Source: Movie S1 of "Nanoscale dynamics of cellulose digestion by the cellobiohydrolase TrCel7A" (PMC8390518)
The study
The authors track single molecules of the cellulose-degrading enzyme Cel7A, from the fungus Trichoderma reesei, on bacterial cellulose (Gluconacetobacter hansenii) fixed to glass, to study how the enzyme interacts with its substrate. This is a cell-free assay.

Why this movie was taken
It accompanies the basic description of the imaging assay. Biotinylated Cel7A carries streptavidin quantum dots (525 nm) and is imaged by TIRF with a 488 nm laser; each labelled enzyme should appear as a spot. Tetraspeck beads, added as fixed markers for stage drift, also appear as bright spots. The glass is blocked with BSA. Unlabelled cellulose is imaged by interference reflection; the grey textured patches are probably this cellulose, but the file has no labels to confirm it. Single greyscale panel. The study's standard recording is 1 frame per second for 1000 s at 21 °C, with 66 nm pixels; this clip's timing and scale are not stated. No clock or scale bar is visible.

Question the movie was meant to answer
Where on the surface do labelled enzymes appear, and how do individual spots behave over time?

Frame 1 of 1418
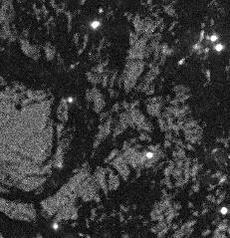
Cel7A is a processive cellobiohydrolase: in other work, its small binding module holds it to crystalline cellulose while its catalytic domain threads a chain, from the reducing end, into a tunnel-shaped active site and cuts off cellobiose units as it slides along. A molecule therefore has several possible fates: bind and leave, bind without moving, or thread a chain and advance until it stalls or lets go. Here the quantum dot reports where an enzyme is and how long it stays, but not catalysis itself. At 21 °C, known runs are slow, a few nanometres per second, so displacement of a spot should build up over many frames.

At the start, the probable cellulose lies as broad mats and smaller ragged fragments, presumably bundled microfibrils, separated by cellulose-poor glass that BSA should keep largely free of enzyme. Fewer than ten intense spots stand out. One sits on a central cellulose patch, while several lie beside fragments or on apparently open glass, where Cel7A has little to hold. Those are probably Tetraspeck beads, though stuck quantum dots are possible, and even the spot on cellulose could be a bead. No dense enzyme coat is evident. One frame cannot show binding or movement; new arrivals, departures and motion relative to fixed spots will be the test.

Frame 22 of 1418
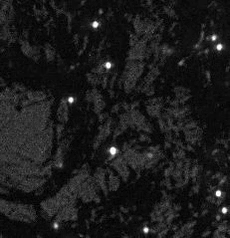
Labelled Cel7A is probably landing on the cellulose from solution: four new spots appear and remain at frame 22. One joins the edge of the central patch by frame 8, one lights up among the small fragments at right at about the same time, one reaches the upper-middle patch by frame 15, and one settles beside a lower fragment by frame 19. Most lie at cellulose margins, where chain ends may be more accessible, though four events cannot establish a preference. Two others, near the lower-left cellulose, last only a few frames, consistent with brief binding or with dots going dark.

The spot on the central patch fades and recovers repeatedly, and the one beside the large mat vanishes at frame 11 then returns in place. This blinking marks both as probably quantum dots, not the beads I suggested. Disappearance alone therefore does not prove release. No spot clearly travels, so sliding is not shown. The cellulose dims evenly with its outlines intact, which points to imaging rather than digestion.

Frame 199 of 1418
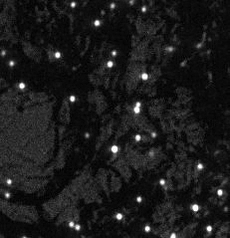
Cel7A is now accumulating on the surface because arrivals outpace losses: from about a dozen bright spots to about thirty-five. Binding is spread over the interval, with a close pair on the central cellulose by frame 81–111, one on the column above it by 111, and a cluster around the central gap by 169.

Most stay where they landed. The pair keeps its spacing, and old spots and cellulose shift sideways together, mainly in abrupt steps, as stage drift, with no resolvable sliding. Along the other axis they separate by up to about two image pixels, so the exact bit of cellulose under a spot is uncertain by that much. Turnover continues: both spots by the upper-right fragments are gone by 169, and one at a central fragment's edge dims and is lost by 199. Release, blinking and bleaching all remain possible. The lower-fragment spot, dark at 51 and 81 but back in place by 111, shows why.

The large mat's interior stays nearly bare while margins and apparently open glass gain spots. Perhaps few chain ends are accessible there, or its upper face lies beyond the evanescent field; spots on glass may mark unseen thin fibrils or nonspecific sticking.

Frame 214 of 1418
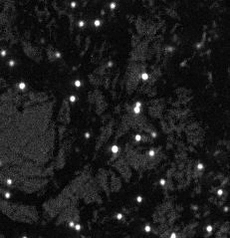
Cel7A arrivals and losses now roughly balance over these 15 frames, so the accumulation of the previous interval pauses. One new spot lights up just above the slim fragment beside the large mat by frame 204, dims at 207 and recovers in place by 211; another appears on dark ground near the top by 214. The spot on the lower edge of the central gap flickers before staying bright from 207, as expected of a blinking dot on an enzyme that never left.

Losses differ in tempo. A bright lower-right spot disappears between 211 and 214, suggesting release or a dark dot, whereas two neighbours on the upper-middle patch weaken over several frames. Such grading could reflect blinking within each exposure or a tether swinging out of the evanescent field. A spot near a lower-right fragment lasts only from about 201 to 204, consistent with a short visit. The survivors hold position, so no sliding is resolved, though so few frames could hide slow runs.

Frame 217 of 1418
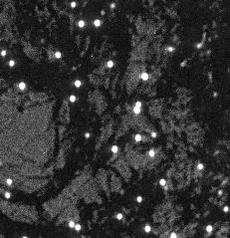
Most labelled Cel7A stays put over these three frames, while a few labels change brightness in place. The spot at the top of the upper-middle patch, dim at 214, is fully bright again by 216 at the same position. That fits a blinking quantum dot, or a tether returning toward the glass, on an enzyme that never left, so its earlier weakening should not count as a loss. A spot on a small fragment left of it brightens too. The whole cellulose image also brightens, which is an imaging effect, but both spots overtake the steadier dot beside the slim fragment, so their recovery is probably real.

Two spots, one near the top edge and one among the lower-right fragments, weaken against this trend by 216. Both remain faintly visible, so release is not shown. A faint spot appears at far right on apparently bare glass by 216, a possible landing or a dot switching on. No sliding is resolved, and the cellulose outlines are unchanged.

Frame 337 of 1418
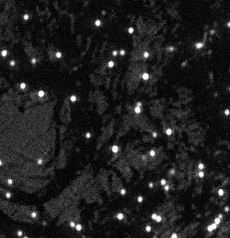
Cel7A accumulation has resumed, so the earlier balance was only a short pause: visible spots rise from roughly forty to just over fifty, with landings outpacing losses. Most arrivals persist, including one near the central gap, faint at frame 237 and bright by 257, and a second spot beside an older one on the right-hand cellulose by 297. In the lower-right corner, one bright spot becomes a row of several between 277 and 317, probably separate enzymes bound along one fibril or fragment edge. The large mat gains a lasting spot on its upper margin by 297 and one inside by 317, so its interior is not wholly inaccessible.

Losses include one of the upper pair by 237 and the bright spot in the central gap, which goes abruptly between 247 and 253. The spot above the slim fragment darkens by 310 but flashes in place at 334, so its enzyme may still be bound. The dimmed lower-right spot recovered in place, consistent with blinking. Beside the central gap, one spot fades as its neighbour brightens at 317, but both were visible together, so this is not a hop. Beyond shared drift, no sliding is resolved.

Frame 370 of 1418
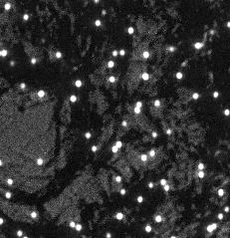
Cel7A keeps accumulating on the surface, apparently faster than before: about fifteen spots are gained against a few lost in 33 frames. Four new spots cluster around the central gap. One beside an older edge spot is faint at frame 353 and distinct by 359; both remain visible together, so this is a second enzyme or a newly lit dot, not a slide. Another lights up on the left-central column by 343–348, and three spread across the upper right by 359. Not every gain is a landing: the dark-ground spot above the slim fragment, bright earlier, is back at its old site from 343, probably a recovered dot. The large mat's interior gains none, consistent with scarce accessible chain ends there.

The spot below the gap brightens at 343, disappears from 353 to 365, then returns in place at 370, more likely blinking than exact rebinding. A spot to its lower right vanishes by 359, and one of the lower close pair is lost too; release or a dark dot could explain either. A spot below the upper-middle patch shows only at 365, perhaps a short visit. Persistent spots show no resolvable sliding.

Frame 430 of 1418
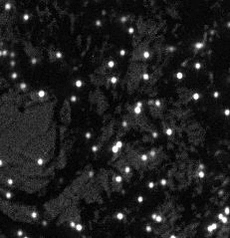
Net accumulation of Cel7A slows: roughly ten spots are gained and six or seven lost over 60 frames. One probable landing persists near the central cellulose from frame 373–380; others reach the upper right by 390 and the dark area above the large mat by 410. Visits vary in length: one beside the older spot above the central gap is visible at 390–420 and gone by 430, while one near the top shows only around 380.

Labels also go dark on bound enzymes. The upper member of the right-hand vertical pair repeatedly dims and recovers, and a lower-right spot missing at 390–410 returns in place by 420, joined by a close neighbour. A small spot just above the large mat's upper margin flickers, stays mostly dark from about 388 to 424 and is back in place by 427: a long dark period, or rebinding at one favoured site. The brighter spot on the margin itself never leaves.

One spot left of the upper-middle cellulose shifts by about one image pixel, but other spots move in steps of that size as the recording drifts, so this is not evidence of sliding. Uniform dimming of the cellulose is an imaging effect, so it does not show digestion.

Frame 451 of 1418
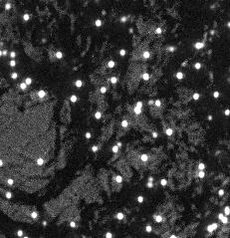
Cel7A binding turns over with little net gain: about six spots appear on the surface and a similar number are lost or nearly dark. Two lasting arrivals settle on or beside the left-central column, one by frame 437 and the next by 441. By 444 others light up on the upper-middle patch, beside the older spot above the large mat, and at the lower edge. The mat's interior again gains none.

One of the lower-left close pair disappears by 433, whereas two spots below the central gap fade unevenly, flickering before vanishing by 451. This could be blinking before release or a prolonged dark state. The upper of the central close pair goes dark at 437 and returns in place by 441, so its enzyme probably never left.

A spot lost by 433 reappears faintly at its old site at 447, then shifts slightly as a neighbour lights up; two overlapping emitters explain this better than sliding. Other persistent spots hold still, including those left of the upper-middle cellulose. Uniform brightening is imaging.

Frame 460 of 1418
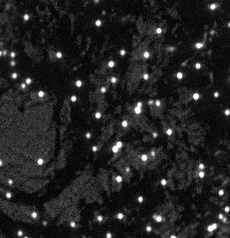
Labelled Cel7A turns over with little net gain, and part of the apparent binding is labels recovering on sites already occupied. The two spots below the central gap that had just gone dark both return in place: one is bright again by frame 454, after a dark spell of only a few frames, and the one lower on that cellulose by 460. Their enzymes probably never left, so their fading was not release. One new spot on dark ground beside the lower fragments grows from faint at 457 to clear at 460. A faint spot at upper right becomes bright by 459, either a landing or a recovering dot.

A close pair on dark ground between the lower patches vanishes together by 453. That could be coincidence, a shared loose fibril leaving the evanescent field, or one molecule that had switched sites within an exposure. The top-left spot instead dims over several frames and is nearly dark at 460.

Two spots near the top dim at 457 and recover in place by 459, so their enzymes probably stayed bound. Other persistent spots hold position; no sliding is resolved. The cellulose dims uniformly, an imaging effect rather than digestion.

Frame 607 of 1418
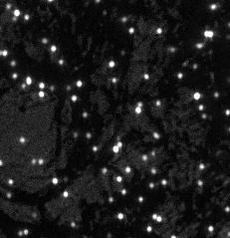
Cel7A accumulates slowly now, with landings only modestly exceeding losses over these 147 frames, yet most enzymes present at frame 460 are still in place, so long, static residence dominates. The large mat, whose interior I called nearly bare, does accept enzyme: one spot appears well inside by frame 558 and persists, another joins the older interior spot by 607, and one settles at its lower margin by 509. Its sites may be sparse rather than absent.

On the thin upper-right fragment, a spot near its tip by 509 becomes a close pair by 558, perhaps sharing an accessible fibril end. Several spots on the central and upper-middle cellulose vanish, through release or dark dots; the bright right-hand spot dims at 509 and recovers in place.

One upper-right spot looks displaced, but it is elongated at 509, so a neighbouring emitter probably replaced it. Another, shifted one spot-width at 558 and gone by 583, remains ambiguous. Sliding is still unproven.

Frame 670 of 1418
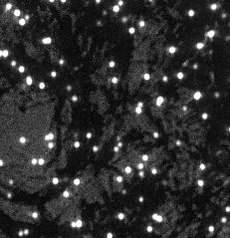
Cel7A turnover is brisk, and a net gain comes only at the end: visible spots stay near seventy through frame 664, then rise to nearly eighty by 670, though the brighter image at 670 may lift some faint ones into view. Losses run throughout. The large mat, where I expected only sparse sites, gains a small group near its right margin: one spot by frame 659, then three within a few spot-widths by 670. This may be a locally disrupted region exposing several chain ends, though chance clustering cannot be excluded. Two other arrivals, one right of the mat and one beside the lower fragment's edge spot, persist from 617.

Binding near the mat's lower corner is briefer: a spot seen at 617 is gone by 628, and another lights up closer in at 659 but not at 670. These separate positions suggest repeated short visits better than one moving enzyme.

Losses include one of the bright upper-right pair by 639. The brighter central-pair spot dims in place by 659, perhaps a second overlapping dot going dark. Long-lived spots hold position, so sliding remains unresolved; the brighter cellulose at 670 is imaging.

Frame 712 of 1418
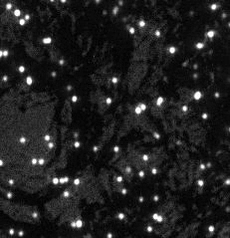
Cel7A turnover continues, now with losses roughly matching or slightly exceeding landings. One arrival on the left-central column persists from frame 684. Off the mat's lower-right edge, one settles by 684 and another lies beside it at 712, perhaps sharing a fibril too thin to see. Losses are scattered: one of the mat's new trio is gone by 677, one near the central gap by 698, and two spots high on the cellulose by 712.

The central close pair explains how apparent motion can arise. Its upper spot is dark at 684, a spot lights slightly to the right at 691, all three emitters are visible at 705, and only the right one remains beside the lower spot at 712. These are separate blinking labels, not an enzyme that slid. A spot on the mat's right margin lights at 684, is absent at 698 and returns in place at 705, fitting blinking or repeated binding at one site. The elongated spot right of the gap is probably two emitters too, so sliding remains unproven.

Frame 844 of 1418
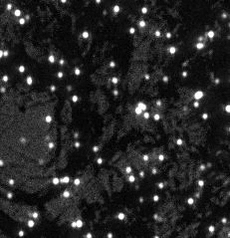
Cel7A accumulates modestly again, with new bound enzymes exceeding losses. Lasting arrivals include one on the left-central column and one beside the central close group by frame 734, another beside the upper-left fragments by 778, and one right of the central group by 822. On the large mat, the right-margin site that blinked earlier is dark at 712, flickers back from about 715 and then stays bright from about 740, so this is one repeatedly lit site, not a new one. Three older interior spots are dim at 844 while neighbours stay bright, consistent with dots darkening individually.

An elongated upper-left spot appears to narrow at 778 and is gone by 800, probably two emitters lost in turn. At 844 a lower close pair has nearly vanished. One site on the right-hand cellulose brightens at 734, fades by 800 and is bright again at 844, fitting blinking or repeated binding there.

Right of the gap, a spot shifts at 734, but a faint one reappears near the original site at 778. Cel7A slides one way, so separate emitters fit better. Long-lived spots hold position; sliding remains unresolved.

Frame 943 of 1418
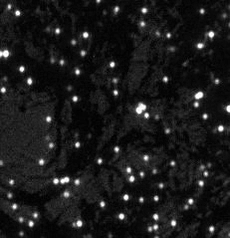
Cel7A keeps exchanging between solution and surface, with landings and losses nearly matched over these 99 frames: roughly twenty spots are gained and about as many lost or nearly dark. A bright arrival at the right cellulose margin is present by frame 880 and stays, and two more settle around the lower-right fragments by 893. Above the central group, by contrast, a spot lasts only from about 892 to 934, a more limited visit or bright period.

The mat's three dim interior spots now diverge: one is bright again in place at 865, dark at 883 and steadily bright from 892; one flickers repeatedly; and the third fades by 865 and does not return by 943. Individual label blinking explains the first two, while release, bleaching or a long dark state could explain the third. One member of the bright right-hand pair also goes dark at 877–893 and recovers by 910, so its enzyme probably never left.

The spot at lower right of the central cellulose flickers before disappearing by 886, without moving. Persistent spots still hold position, so bound enzymes look static, and catalysis stays untested.

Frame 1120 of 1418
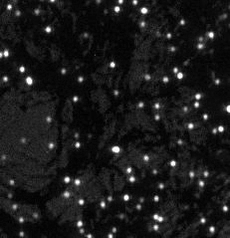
Cel7A continues to exchange with little net gain over these 177 frames, but the main event is a rapid local loss in steps. In the bright central group, the brightest spot goes between frames 973 and 976, its partner by 979, leaving one dim spot, and the lower-right neighbour by 994, while a spot just beyond them stays bright. The separate steps favour individual release or darkening over a fibril or cluster leaving as one, although three losses within about twenty frames, side by side, could still reflect a locally loosening surface. The cellulose outline shows no obvious change. As the group goes, the flickering spot at the left edge of the central cellulose becomes bright and elongated by 988 and stays so, probably two labels; nothing is seen crossing between the two places.

Elsewhere losses are staggered: in the row below the mat, the left spot goes by 1018 and the next by 1042. Two enzymes probably land side by side at upper right by 1061, next to a spot present since 973; all three are visible together, so this is not sliding. A spot also joins the one right of the lost group by 1091. The interior mat site that had gone dark glows faintly again from about 1050. One of the right-hand pair darkens at 1002, recovers by 1061, then disappears again by 1120. Long-lived spots still show no resolvable sliding.

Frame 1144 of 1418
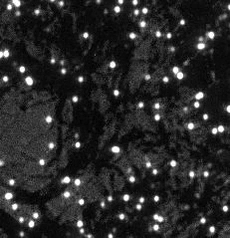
Cel7A labels outpace loss again: about a dozen spots appear or brighten on the surface over these 24 frames, while seven or eight are lost or nearly dark. Several are returns rather than landings. The bright spot in the large mat's interior, long lit but dark at frame 1120, is back in place by 1124–1128, as another dim interior spot fades; its enzyme probably stayed bound. Other gains light up among the upper-left fragments by 1128, on the lower-left fragment and at the edge of the upper-middle cellulose by 1136. Two upper spots already faint at 1120 may also be dots recovering on bound enzymes.

On the central cellulose, a site dark since about 1087 lights up again beside its neighbour by 1132. Both shine together through 1140 before the neighbour is lost, so the apparent shift is exchange of emitters, not sliding. The right-hand spot that elongates by 1136 has probably gained a second label too. Nearby, the upper member of a close pair is dark from 1124 to 1132 and returns in place, fitting blinking. Long-lived spots still hold position; the brighter cellulose late on is imaging.

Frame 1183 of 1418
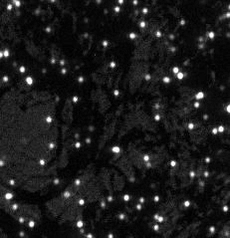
Cel7A turnover continues, with losses or dimmed labels slightly outnumbering gains over these 39 frames. Lasting arrivals include one among the lower-right fragments by frame 1157, while one above the upper-middle column and two in the dark gap right of the mat appear only from 1180, so their persistence is untested.

Labels again go dark on enzymes that probably stay bound: on the central cellulose, a spot bright at 1151 is missing at 1157 and back in place by 1163, and a new upper-left spot fades at 1170–1177, then recovers. In the mat's interior, a long-used site is bright at 1153–1159, dims to a faint trace and brightens again in place at 1174, so blinking fits better than a single short visit.

Below the mat's lower-right edge, a bright spot seems to jump left, but the left spot already shows beside it at 1163 and the bright one is lost by 1177, so these are separate emitters. Long-lived spots hold position, leaving sliding unresolved.

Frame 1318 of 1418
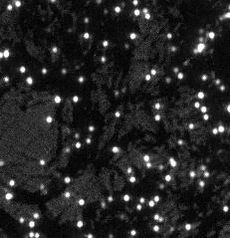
Cel7A binding outpaces loss modestly over these 135 frames, with turnover on nearly every patch. One large cluster of label lights up at the upper right by frame 1205 and remains to 1318, elongated and varying in brightness, so it is probably several enzymes, or an aggregate, at one site. On the right-hand cellulose, a lasting arrival by 1251 completes an arc of four spots, perhaps following one fibril edge. The mat's corner site, faint at 1183, is bright from 1273, while an enzyme just inside is seen from 1205 to 1295 and gone by 1318.

Many bound enzymes probably outlast their label's dark periods: one in the lower mat is missing only at 1295, and a pair member on the central cellulose is dark at 1251–1273, then returns in place. The left spot of the upper-right trio dims and appears to shift slightly from 1251, but loss of one overlapping emitter explains this without sliding. Other long-lived spots hold position.

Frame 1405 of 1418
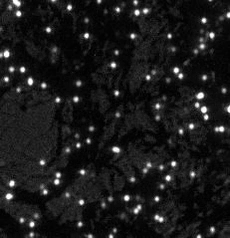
Cel7A exchange is again close to balanced over these 87 frames, with staggered gains and losses. One enzyme probably lands on the cellulose below the large mat's lower-right edge by frame 1327–1333 and stays. A close pair at that edge also lights up by 1333 and is present at 1405, but both sites had been lit together around 1270–1280, so these may be returning labels or repeated binding. The bright upper-right cluster shrinks by 1391 and resolves into separate spots by 1405. That favours several neighbouring enzymes, with some released or dark, over one compact aggregate.

Two upper-middle spots seem to move together, but the old upper spot coexists with the new lower one at 1333, and the new upper one is clear only by 1376: replacement, not sliding. On the central cellulose, both pair members are visible at 1318; the lower goes dark and returns in place by 1361, after the upper is lost.

The mat's corner spot is missing from 1347 to 1391 and back by 1399, either a long dark period or rebinding, whereas the bright interior spot vanishes by 1333 and stays gone. One right-hand pair member shifts slightly but elongates first, so overlapping emitters are likely. Sliding remains unproven.

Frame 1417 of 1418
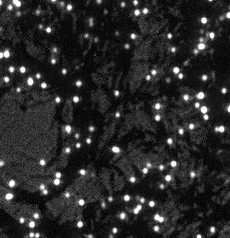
Cel7A labels increase modestly over these 12 frames: about fifteen spots appear or brighten against a few lost, but the image at frame 1405 is unusually dim, so several gains are dots recovering on enzymes already bound. The strongest real gain, just right of the large mat, is faint at frame 1411 and bright from 1413. Others reach the right-hand cellulose by 1411–1413. One below the central cellulose, already faint at 1405, may be a recovering dot. Two upper-central spots shine until 1413 before one vanishes and the other dims.

One lower-right pair member dims strongly at 1411 and is back by 1413, fitting blinking on a bound enzyme. Just above that pair, a spot fades by 1407 and is gone by 1411 as another lights up beside its site. An enzyme rebinding nearby is possible, but unrelated exchange fits equally well.

The movie therefore ends with Cel7A spread over cellulose patches, fragments and dark ground alike, clearly sparse only inside the large mat, and still exchanging. Long-lived spots hold position, so sliding and catalysis remain unproven.

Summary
Cel7A, known from other work to thread cellulose chains and cleave off cellobiose as it slides, is seen here only as a bound label. The movie shows an exchange between solution and surface that slowly fills. Fewer than ten bright spots at frame 1 become about thirty-five by 199, about fifty by 337 and about sixty-five by 370. Growth then slows as landings and losses nearly balance, with about seventy at 607, eighty at 844 and just over ninety at 1417.

Residence varies widely. Some spots last a few frames, whereas the one beside the slim fragment is at the same site, with brief dark spells, from 1 to 1417. The one left of the central cellulose is less continuous: dark from about 770 to 905, then bright again, so blinking, rebinding and a new enzyme are all possible. Many labels go dark and return in place, so disappearance alone does not mean release. Long-lived spots share a common drift that the cellulose follows to within about two image pixels. Cellulose outlines persist; neither digestion nor sliding is demonstrated. Frames cannot be converted to seconds with confidence.

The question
The movie answers this partly. Labels appear on cellulose patches, small fragments and dark ground at similar density, with no measurable excess at patch margins; only the large mat's interior is clearly sparse (337, 607, 1120, 1417). Individual spots arrive abruptly or grow from faint, then persist, blink or vanish. Frames 353–370 show a spot going dark and returning in place. Apparent shifts mostly resolve into neighbouring emitters, as at 684–712; the largest displacements all involve elongated or overlapping spots.

Because labels do not favour the grey patches, specific binding is not shown here, and blinking, bleaching, beads and free dots blur enzyme residence. Sliding is untested rather than excluded: in a similar assay under 9% of molecules moved, with runs averaging 36 nm at 3.4 nm/s [PMC10799419], less than one 66 nm pixel if that scale applies, and positions in this clip change in whole-pixel steps. The study's companion Movie S2 plots one processive molecule advancing about 75 nm beside a static one, which needs tracking finer than this file allows.

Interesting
1. The large mat's interior has less than half as many lit sites per area as the other patches, while dark ground has about as many as cellulose. Accessible chain ends may be scarce on its upper face, or thick cellulose may lift enzymes out of the evanescent field; dark-ground spots may mark thin fibrils that the grey image misses, or nonspecific sticking. The pattern is fairly sure, its cause is not. Test with fluorescent cellulose, dot-only and no-cellulose controls, and varied TIRF depth.

2. Certain sites light up again and again. About a third of all onsets, counting only those after at least 30 dark frames, fall on a site lit before, although such sites cover only about 5% of the field; the mat-corner spot (1318–1405) and the mat's right margin (676–742) are examples. These could be blinking labels on enzymes that never left, or local defects that trap enzymes in turn. Reuse is well supported, its cause is not. Test with non-blinking dyes, two-colour enzymes and a catalytically inactive mutant.

3. The bright central group and its neighbour vanish in three steps between 973 and 994, while the next spot stays. Separate steps argue against one fibril detaching whole; a locally loosening surface, perhaps helped by digestion, or coincidence is possible. Confidence is low. Test with labelled cellulose, faster imaging, and inactive enzyme or added cellobiose as an inhibitor.

